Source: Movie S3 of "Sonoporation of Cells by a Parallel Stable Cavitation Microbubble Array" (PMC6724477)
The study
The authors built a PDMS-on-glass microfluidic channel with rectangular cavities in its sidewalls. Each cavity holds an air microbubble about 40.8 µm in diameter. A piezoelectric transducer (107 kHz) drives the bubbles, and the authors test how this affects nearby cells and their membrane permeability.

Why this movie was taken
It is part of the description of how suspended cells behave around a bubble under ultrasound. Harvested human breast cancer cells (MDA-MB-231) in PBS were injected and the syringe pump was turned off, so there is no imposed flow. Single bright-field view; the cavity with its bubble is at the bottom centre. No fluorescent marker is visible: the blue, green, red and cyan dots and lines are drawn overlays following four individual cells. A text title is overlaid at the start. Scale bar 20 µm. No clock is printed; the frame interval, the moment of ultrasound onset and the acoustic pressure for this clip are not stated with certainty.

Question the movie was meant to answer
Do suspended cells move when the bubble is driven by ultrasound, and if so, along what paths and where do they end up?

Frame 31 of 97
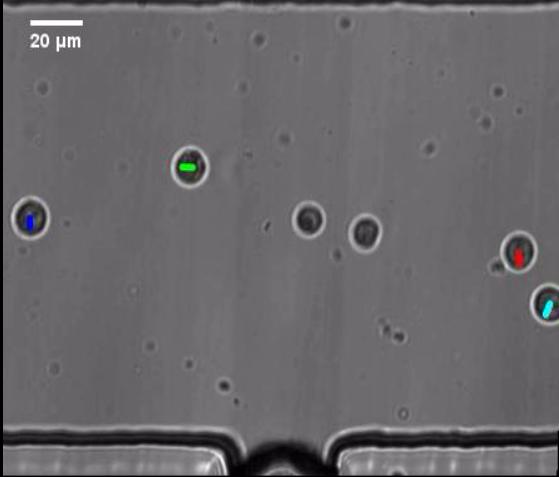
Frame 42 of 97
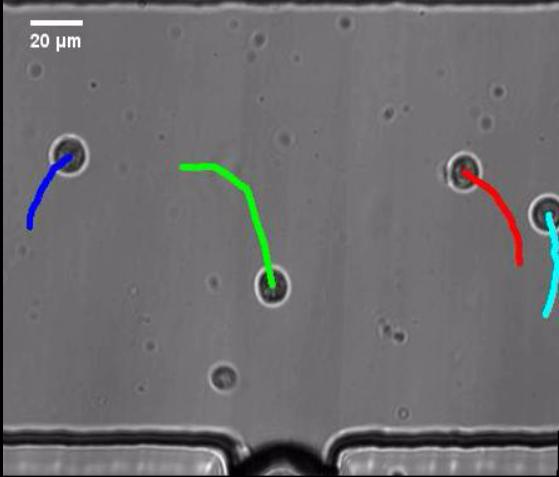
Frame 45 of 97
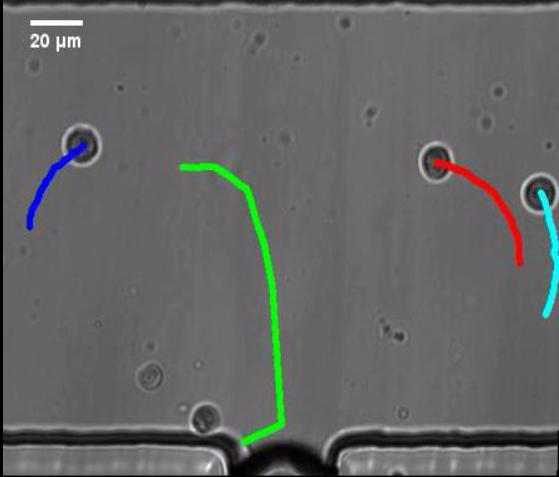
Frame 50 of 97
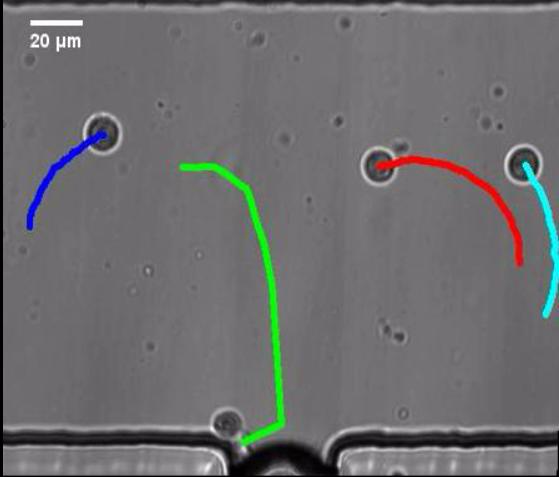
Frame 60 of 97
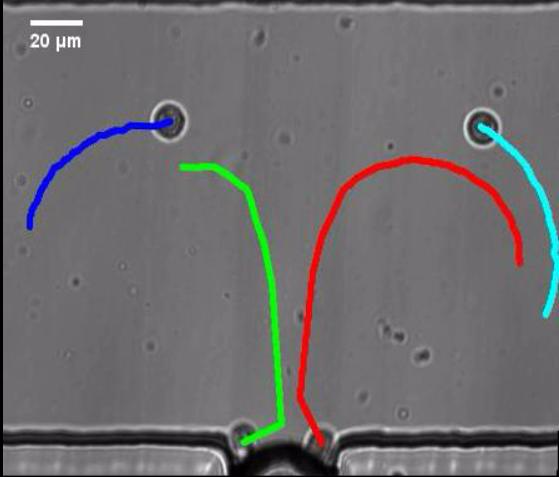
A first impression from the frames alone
Midline jet runs toward the bubble, with return up the flanks. Seen: flank cells move away from the bubble's wall, curve inward and accelerate down the midline to the cap; drifting debris follows the same sense. My summary noted that the study's tracer movie, as it plays, runs the opposite way on the midline. Established: sidewall-bubble streaming can run in either sense depending on drive, oscillation mode and confinement. Inference: this clip may sit in a different streaming regime, and the sense may decide whether cells are delivered to the bubble or expelled from its front. The background does not explain the difference.

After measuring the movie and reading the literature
Cells and tracer beads circulate opposite ways
In one movie, four of four tracked cells rise along the sides and run down the centre line onto a vibrating wall bubble, while the paper's one bead movie and its flow map show the opposite circulation, although the text says the two agree.

The movie was made to show where suspended cancer cells go when a wall bubble is driven. After 30 identical still frames, 4 of 4 tracked cells go inward and down the centre line to the cap; the 3 that start on the flanks first move away from the bubble's wall. Steps grow from roughly 6-11 pixels per frame on the flanks to roughly 60-90 near the bubble. All 26 correlation windows that register motion, of 96, point inward or away from the wall, but the other 70, including the midline, read about zero, and the cells themselves contribute. One debris clump to the right appears to complete the loop, down to the bubble, out along the wall and up; it loiters in frames 67-69 and its identity is inferred. Streaming is the natural reading, with radiation force perhaps mattering at capture, as the authors argue. Flow right at the cap is unresolved: untracked cells scatter irregularly there.

The paper's bead movie runs the other way. On 47 genuine frame pairs, 4 of 4 windows show beads leaving the bubble on the midline (10-14 pixels per frame) and returning to the wall on the flanks (8-11); halves agree, and swapping frames flips the sign. The printed velocity map agrees with the beads. The cell paths in Figure 3b have no arrows, and the text says they agree with the measured streamlines: right for shape, wrong for direction. The observation is confirmed, for one movie against one.

The cause is untested. The deciding experiment, beads and cells filmed together at one bubble, is not in the files. I favour two real streaming states, about 55%: other modes are reported to give other patterns in this device family, and the caps may differ in height (one rough threshold). Against it, the paper uses one frequency and quotes the same pressure for beads and cells. A reversed bead movie (about 20%) remains open, because steady viscous flow has no visible arrow of time and the map presumably shares its recording; so does a height difference in a three-dimensional vortex (about 15%). The rotation movie gave no direction. A reversed cell movie is very unlikely: free cells and a sharp cap come first, pinned cells last.

Streaming that changes with mode, amplitude or bubble size is already published in related systems. What is left is an unacknowledged mismatch inside one paper, and a caution: its bead map should not be used to predict how cells reach the bubble in this device until both are filmed together.

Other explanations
(1) Bead file stored or played in reverse, about 20%. For: steady viscous flow has no visible arrow of time. The paper's map has the same sense but presumably comes from the same recording, so it is no independent check. Not excluded.
(2) Different heights in a three-dimensional vortex, about 15%. For: cells blur near the bubble, and PMC4814581 reports out-of-plane vortices at PDMS sidewall bubbles. Focal planes unknown; not tested.
(3) Cell movie reversed, about 3%. Against: stills with a sharp fringed cap come first, the fringes vanish at 31, cells end pinned, and Figure 3a is labelled as before ultrasound.
(4) Cells pulled by radiation force against an opposite flow, about 4%. Against: 3 of 3 flank cells first leave the wall, and 1 clump loops in the same sense. That rests on one clump.
(5) Overlay or measurement error, about 1%. Against: the drawn lines sit on the visible cells in the sheets.

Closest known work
Nearest opened: PMC4814581 (keyword passages). Same: sidewall-microcavity bubbles, with modes and frequency changing the streaming pattern, in-plane or out-of-plane. Different: the passages seen do not report a midline reversal at one fixed frequency, nor cells and beads disagreeing.
PMC13665997 (opened, passages): enlarging bubbles from about 27 to 37 um reverses flow at fixed ultrasound, but by phase differences among several neighbouring bubbles.
PMC10899490 (opened, passages): 97.5 kHz bubble-array sonoporation; streamlines form vortices that flow 'towards the vertex'. No conflict between cells and beads seen.
PMC10724404 (opened, one passage): amplitude and frequency dependence of streams changes the force direction on bubble microrobots.
PMC7601848 (not opened, abstract only): counter-rotating vortex pair at a bubble in a channel.
Lead from memory, untested: fountain versus anti-fountain streaming at wall bubbles with frequency (Hilgenfeldt group); not found in my searches.
Left as new: only the unacknowledged mismatch of direction inside this paper, in one movie pair.

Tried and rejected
Correlation velocimetry in the core of both movies failed (zeros or low correlation from static residue, overlays and fast streaks), so it gives no midline flow in the cell movie and only outer windows in the bead movie. Trapped-cell rotation (s006) was measured to infer local sense: the angular peak was 0 to -1 degrees at lags of 1-3 frames, while a synthetic 10-degree shift was recovered. It gives no direction, and fast rotation could alias, so it counts neither way. Cap outlines give only a weak size comparison. Untracked cells near the bubble could not be followed reliably between frames 39 and 46.

